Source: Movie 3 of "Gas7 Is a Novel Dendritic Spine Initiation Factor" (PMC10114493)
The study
The authors express or deplete Gas7 in rat hippocampal neurons and image dendrites and dendritic spines (small actin-rich protrusions), to test what Gas7 does there and how it relates to the actin cytoskeleton.

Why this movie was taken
It is part of the experiments on actin and Gas7. A dendritic segment of a pyramidal neuron in primary rat hippocampal culture (DIV14) expresses RFP-LifeAct, which labels filamentous actin, and GFP-tagged Gas7. The same dendrite is filmed before and after 5 µM latrunculin B, which sequesters actin monomers and so blocks filament assembly. Live confocal imaging, 63× objective. Four panels play together: top row before treatment, bottom row after (labelled "After Latrunculin B"); left RFP-LifeAct, right GFP-Gas7. Grey scale is inverted, so darker means more fluorescence. One frame every 3 min, 10 time points (30 min) per row, played at 8 frames per second; no clock or scale bar is visible in the frames supplied.

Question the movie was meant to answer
Does the distribution of each of the two labels along the dendrite differ before and after latrunculin B, and how does each behave over time?

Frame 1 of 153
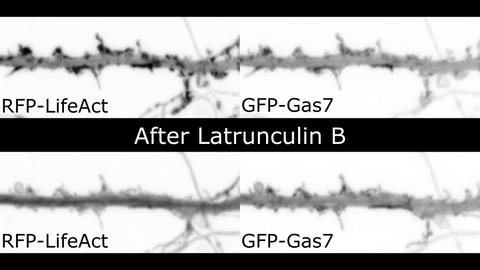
This dendrite keeps most of its dynamic actin in its spines and in patches beneath the shaft membrane. In other work most spine F-actin turns over in under a minute and a smaller stable pool in about 17 min (PMC4122166), so sequestering monomers should drain the network, the stable pool last. Gas7's F-BAR domain is unusually flat and forms two-dimensional sheets with slow turnover on membranes in macrophage and liposome studies (PMC6802115), and it partners actin-assembly factors. The drug therefore asks whether Gas7 is held in place by filaments or by something else, such as membrane or its own assemblies.

Before treatment, LifeAct concentrates in spine heads, the side branch and elongated patches along the shaft edge, over a paler shaft. Gas7 is enriched at many of the same spines and patches, but far less in the side branch.

In the first post-drug time point, LifeAct has already lost most of these hotspots and fills the shaft fairly evenly, probably as probe freed from lost filaments. The densest spine head of the distal cluster, at least twice the shaft signal before, is now paler than the shaft. Gas7 still marks protrusions and an edge patch at the site where LifeAct was strong, so much of its local enrichment has outlasted the visible F-actin there. A small drug-resistant actin pool could remain, and how long the drug had acted is not stated.

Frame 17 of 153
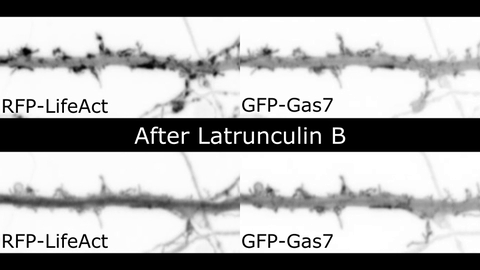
Before the drug, the actin network remodels protrusions within a single 3-minute step. The end of the side branch changes from an elongated process to a rounded, LifeAct-rich swelling, and the lobed protrusion just beyond the branch point gives way to flatter actin patches against the shaft. Such reshaping probably reflects branched filament assembly pushing membrane out in one place while disassembly lets it withdraw in another. The long edge patch persists but its LifeAct outline shifts, so it is a maintained site rather than a fixed structure.

Gas7 stays enriched at that patch, but is only pale in the new swelling despite its strong LifeAct. Gas7 therefore does not simply scale with F-actin, though a lag in recruitment is possible.

After latrunculin, the same interval brings almost no change: LifeAct stays diffuse, protrusions hold their shape, and Gas7 spots remain in place. This fits protrusion motility needing ongoing filament assembly, while Gas7 retention over these minutes does not visibly require it.

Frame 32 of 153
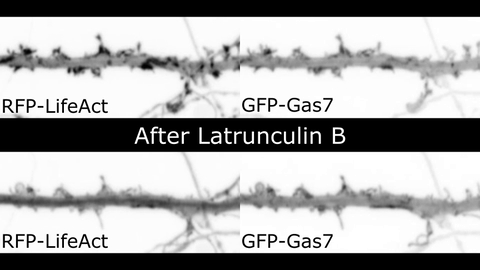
Before the drug, filament turnover keeps redistributing actin between neighbouring sites. In one 3-minute step the long edge patch breaks up into a compact spot at the membrane and a band slanting across the shaft. Beyond the branch point, a flat actin strip is replaced by separate puncta and a dense, head-like spot at the edge. A thin protrusion on the lower side of the shaft shortens to a stub, and LifeAct builds up at the base of the tall spine opposite. The side-branch swelling persists but its LifeAct thins inside, so its filament load is not fixed either.

Gas7 follows part of this: its edge patch becomes shorter and more compact, and it strengthens at the tall spine's base. It stays pale in the swelling, which makes a mere 3-minute recruitment lag less likely.

After latrunculin, a thin protrusion in a similar position holds its length and the Gas7 edge patch barely moves, while the side-branch tip curls into a loop outlined by Gas7. LifeAct is still mostly in the shaft, but it has begun to gather in one spine head of the distal cluster, from about 0.77 to 0.94 of the shaft signal over 6 min, with no gain in Gas7 there. Either some filaments are re-forming in the drug or freed probe is re-entering the spine.

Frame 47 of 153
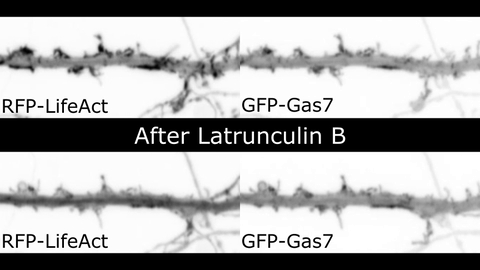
Before the drug, the edge-patch actin reorganises again. Within one 3-minute step, the compact spot and slanting band give way to a long, thin LifeAct streak along the lower shaft membrane and a mottled mesh nearer the branch point. Gas7 lengthens into a matching edge streak but shows little of the mesh, which suggests it favours the membrane-apposed part of this network.

Assembly and loss proceed side by side. A faint, straight protrusion extends from the upper shaft near the branch, the lower-side stub regains a thin tip, and LifeAct builds up in the spine cluster and along the lower edge far from the branch. Meanwhile, the side-branch swelling narrows; the dense spot beyond the branch persists, now joined by a LifeAct band crossing the shaft.

After latrunculin, the dendrite can still make a protrusion: a thin, straight filopodium-like process appears beside the distal spine cluster in both labels. The side-branch tip also flattens from a loop. Other protrusions and the Gas7 edge patch stay put. LifeAct has meanwhile become patchier, with denser spots in the distal spine head, at the base of its upper-shaft neighbour and in slight mottling near the Gas7 patch. New outgrowth and these spots together suggest that some filament assembly continues, though not how much.

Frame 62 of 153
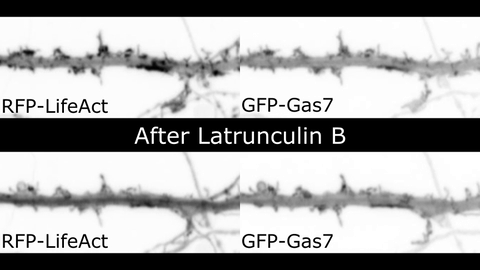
Before the drug, the dendrite rebuilds its actin at established sites. Over one 3-minute step, the thin edge streak and neighbouring mesh become a thicker, denser LifeAct patch extending toward the branch point. Gas7 stays a narrow streak along the lower membrane and does not thicken to match, which supports a preference for the membrane-apposed part of the network.

The faint, straight protrusion on the upper shaft has withdrawn to at most a short stub, so it lasted only minutes, as exploratory filopodia do in other work. The tall spine loses its bent, knobbed tip for a straighter one while LifeAct puncta cluster at its base, where Gas7 is also enriched. The side-branch swelling spreads sideways as its stalk loses LifeAct; Gas7 fills the new shape but stays pale. Beyond the branch, the transverse LifeAct band is lost while the compact edge spot below it persists.

After latrunculin, the new thin process beside the distal cluster and the Gas7 patch both hold. LifeAct continues to concentrate: the distal spine head now exceeds the shaft, at about 1.1 times its signal, and the edge beside the Gas7 streak is more mottled. Gas7 at that head does not rise, and a thin process crossing the dendrite does not brighten in LifeAct, so sharper focus is an unlikely cause. Renewed filaments are the likelier reading.

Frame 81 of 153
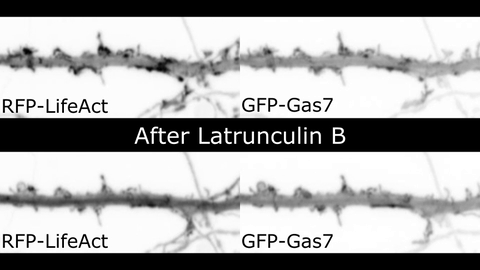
Before the drug, the dendrite shifts its densest actin toward the branch point while dismantling it elsewhere. In one 3-minute step, the thick edge patch thins at its far end and LifeAct concentrates in a band reaching across the shaft, nearer the branch. Gas7 keeps to the lower membrane as a streak and marks this band less strongly, though it does gain a distinct spot at the band's upper end. Its preference for membrane-apposed actin is therefore partial.

A compact, LifeAct-dense spot appears where the side branch meets the shaft. Gas7 marks it only moderately, so actin may have assembled there faster than Gas7 joined it, or Gas7 may be limited by membrane shape. Just beyond the branch, the edge spot fades, and a thin, forked protrusion on the upper shaft fills into a wedge, probably by branched assembly between its arms. The side-branch swelling breaks into narrower lobes, still pale in Gas7.

After latrunculin, the thin process beside the distal cluster is gone in both labels, having lasted only the two preceding time points, so residual motility includes withdrawal. LifeAct builds up further in the tall spine's tip, in a bump on the lower side of the shaft and at a spot in the shaft before the branch point. Gas7 already marked these sites, and its edge streak barely changes. Actin thus seems to return to places where Gas7 had stayed.

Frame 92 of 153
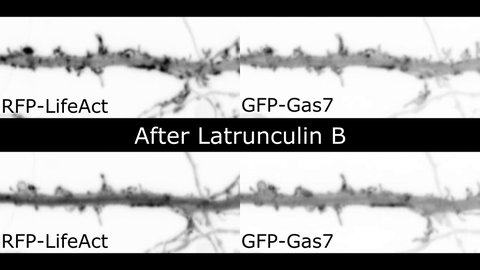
Before the drug, the dendrite dismantles actin it had built one 3-minute step earlier. The dense band across the shaft near the branch point thins into separate spots, while LifeAct strengthens in a streak along the lower membrane farther from the branch. Gas7 marks that streak most strongly but also keeps a distinct spot within the remaining band, so it is not confined to membrane-apposed actin seen edge-on.

The tall spine loses the dense LifeAct cluster at its base and thickens along its neck and tip. Gas7 fills the thickened spine too, so here the labels move together. In the distal spine cluster, actin gathers into one compact head that Gas7 also marks strongly, at about twice its shaft level. The spot at the side-branch base shrinks, the branch's lobes merge into a tapered, mottled process, and the wedge beyond it is forked again, so its infill was transient.

After latrunculin, a pale knob on the lower side of the shaft swells into a rounded bulge, faint in both labels. With little LifeAct inside, it could be membrane ballooning where cortical actin is weak. Beside it, the bump keeps gaining LifeAct and now matches the shaft, as does the dense spot before the branch point. The Gas7 streak holds. Actin recovery is therefore local, strongest at particular spines and shaft spots.

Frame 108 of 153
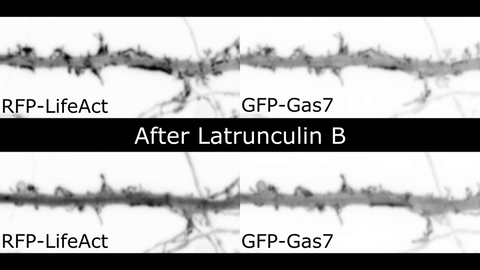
Before the drug, the dendrite consolidates its patch actin against the membrane. In one 3-minute step, the separate spots across the shaft near the branch point are lost, while the lower edge streak becomes a dense, continuous LifeAct band reaching toward that point. Gas7 stays on the same membrane but condenses over a shorter length and does not follow the band to its branch-point end. Newly added edge actin is therefore not enough to bring Gas7 with it within 3 min.

Elsewhere, actin loads at protrusion bases. The thin lower protrusion gains a LifeAct-dense wedge at its root, and the tall spine thins at its tip as LifeAct gathers at its base, with Gas7 enriched there too. The round loop on the upper shaft opens into a tented arch, outlined faintly by Gas7. The compact head in the distal cluster breaks into flatter spots.

After latrunculin, protrusions, the pale bulge and the Gas7 streak hold. LifeAct along that streak has levelled off, but it still rises in the distal spine head and in the bump on the lower side, both now denser than the shaft. Gas7 at these sites changes little. Actin recovery thus goes on at spines after it has slowed at the shaft edge.

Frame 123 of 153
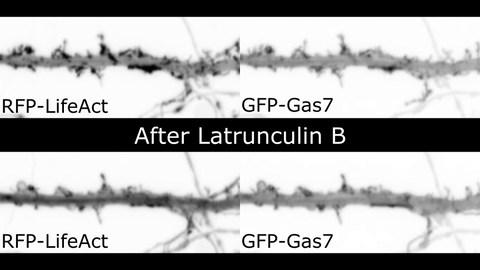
Before the drug, the dendrite condenses its patch actin instead of extending it. In one 3-minute step, the LifeAct band along the lower membrane retracts from the branch-point side into a shorter, thicker clump, while a separate curved patch appears beside the side-branch base. Gas7 thickens and strengthens within the clump, to its densest so far, but marks the new patch only weakly. At this established site, the two labels build up together.

LifeAct also builds up at the tall spine's base and in a band slanting into the shaft, where Gas7 shows no comparable gain. A neighbouring upper-shaft spine sends out a thin, knobbed process, faint in both labels. The lower protrusion loses its root wedge, the tented arch becomes a spiky protrusion over a dense base, and the side branch resolves into thin processes with a compact LifeAct spot. Local assembly and disassembly, probably sharing one monomer pool, could produce these opposite changes.

After latrunculin, the shaft protrusions and Gas7 streak hold, but the side-branch tip bends into a hook. This movement could be passive or driven by actin. LifeAct in the distal spine head and the lower bump is level with the previous time point, while it still rises at the base of the upper-shaft spine.

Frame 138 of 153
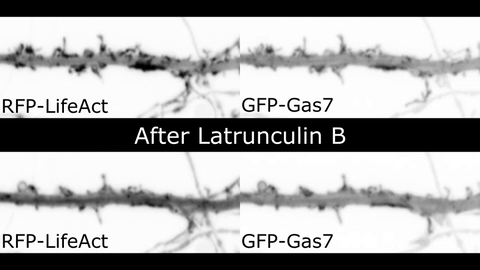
Before the drug, the dendrite is still redistributing actin after nine 3-minute steps, so it shows no sign of settling. The dense LifeAct clump stays on the lower membrane while mesh reappears in the shaft above it. Gas7 extends as a streak along that membrane and largely leaves the mesh unmarked, as in most earlier steps.

The tall spine loses most of the slanting LifeAct band at its base and thins. Its neighbour's new process lengthens and straightens, and a small rounded bulge rises between them; Gas7 outlines both. The lower protrusion broadens at its root again, so that site fills and empties repeatedly. LifeAct also condenses in the side branch's stalk.

After latrunculin, several protrusions change at once: an upper-shaft spine loses its thin far limb and keeps only the dense one, the tall spine fades at its tip, the pale lower bulge goes down and the side branch's hooked tip fades. Each change shows in both labels, so it is retraction or movement out of the focal plane, not loss of one protein. The Gas7 streak and spine spots persist. LifeAct now stands out at many of the same sites, so Gas7 outlasted the early loss of actin enrichment but has not spent the whole period without visible actin beside it.

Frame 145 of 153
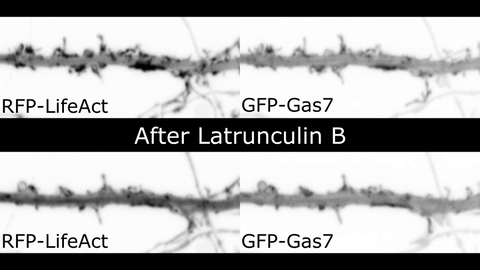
Neither dendrite changes here: spines, side branch, LifeAct patches and Gas7 streaks are identical in both rows. This is the tenth time point still being displayed, so the stillness says nothing about actin slowing before the drug or about further Gas7 stability after it.

This last time point does allow a direct comparison. Untreated, the dendrite holds dense LifeAct in its membrane patch, spines and branch base, while Gas7 marks mainly the membrane side of that patch and the protrusions. After latrunculin, LifeAct fills the shaft much more evenly, but it also stands out at spots: the distal spine head and a bump on the lower side are about 1.2 times the shaft signal, against about 2 times in the untreated row. The recovery is thus partial. Gas7 keeps its streak and spine spots, probably through membrane binding or self-assembly. Those sites now carry LifeAct again, so surviving or re-formed filaments could also help hold Gas7.

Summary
The untreated dendrite continually rebuilds actin at recurring sites. LifeAct concentrates in spines, the side-branch base and a long patch beneath the shaft membrane, and all of these change in each 3-minute step. The patch is a streak at 9 min, a band across the shaft at 15 min and a thick clump at 24 min; thin protrusions come and go. Filament assembly beside disassembly probably drives this. Gas7 holds a narrower streak along the patch's membrane side and marks many spines, but labels the shaft mesh only partly and the side branch weakly.

By the first post-drug time point (0 min of that row), LifeAct hotspots have largely given way to shaft signal, probably probe freed from lost filaments. LifeAct then gathers again, gradually, in particular spines, shaft spots and the membrane edge. The distal spine head rises from about 0.8 to 1.2 times the shaft signal by 27 min, against about 2 before the drug. Gas7 keeps its streak and spine spots throughout. Most protrusions hold their form, but a thin process appears at 9 min and is gone by 15 min, a pale bulge swells at 18 min, and some tips fade at 27 min.

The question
The movie answers partly. For LifeAct, the difference is clear: patchy and quickly changing before the drug (frames 1, 47, 81, 123), mostly diffuse just after it (bottom row, frame 1), then partly re-concentrating at fixed sites (bottom row, frames 62–145). Gas7 remains enriched in spines and the edge streak in both rows. Before treatment its patch shifts and reshapes with actin; afterward it is steadier, with small outline changes. Gas7 localisation therefore survives the early loss of most visible actin enrichment.

Independence from actin is not established. Residual filaments are possible, and LifeAct returns during the filming, so later Gas7 retention is not retention without actin. Drug exposure before the bottom row is unstated, there is no vehicle or washout control, and this is one dendrite.

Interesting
1. LifeAct re-concentrates in the drug at sites where Gas7 had stayed, so the two labels match better with time while Gas7 itself hardly changes. Gas7 might seed or protect filaments there, the drug may be losing potency, or freed probe may be moving back into spines. The recovery is high confidence, since a crossing process and the Gas7 label do not brighten with it; its cause is low confidence. Test with refreshed drug, phalloidin staining over time, and Gas7 depletion.

2. Gas7 follows the membrane side of the actin patch more than its shaft mesh (frames 47, 62), though it also forms a spot in the shaft band (frames 81, 92). It may bind a particular membrane domain and position actin assembly; in other cells it forms flat, slowly exchanging sheets on membrane (PMC6802115). Moderate confidence; resolution and saturated LifeAct limit this. Test by super-resolution imaging, F-BAR membrane-binding mutants, and FRAP with and without drug.

3. A ring-shaped protrusion outlined by Gas7 persists on the upper shaft after latrunculin, in a cluster that was LifeAct-dense before it (frames 1, 145), and a similar pale bulge swells on the lower side at 18 min and goes down by 27 min. These could be membrane rounding up where cortical actin is weak, or a looped process in the first case. Low confidence, because the ring's formation was not filmed. Test with a membrane marker, imaging through drug addition, and electron microscopy.

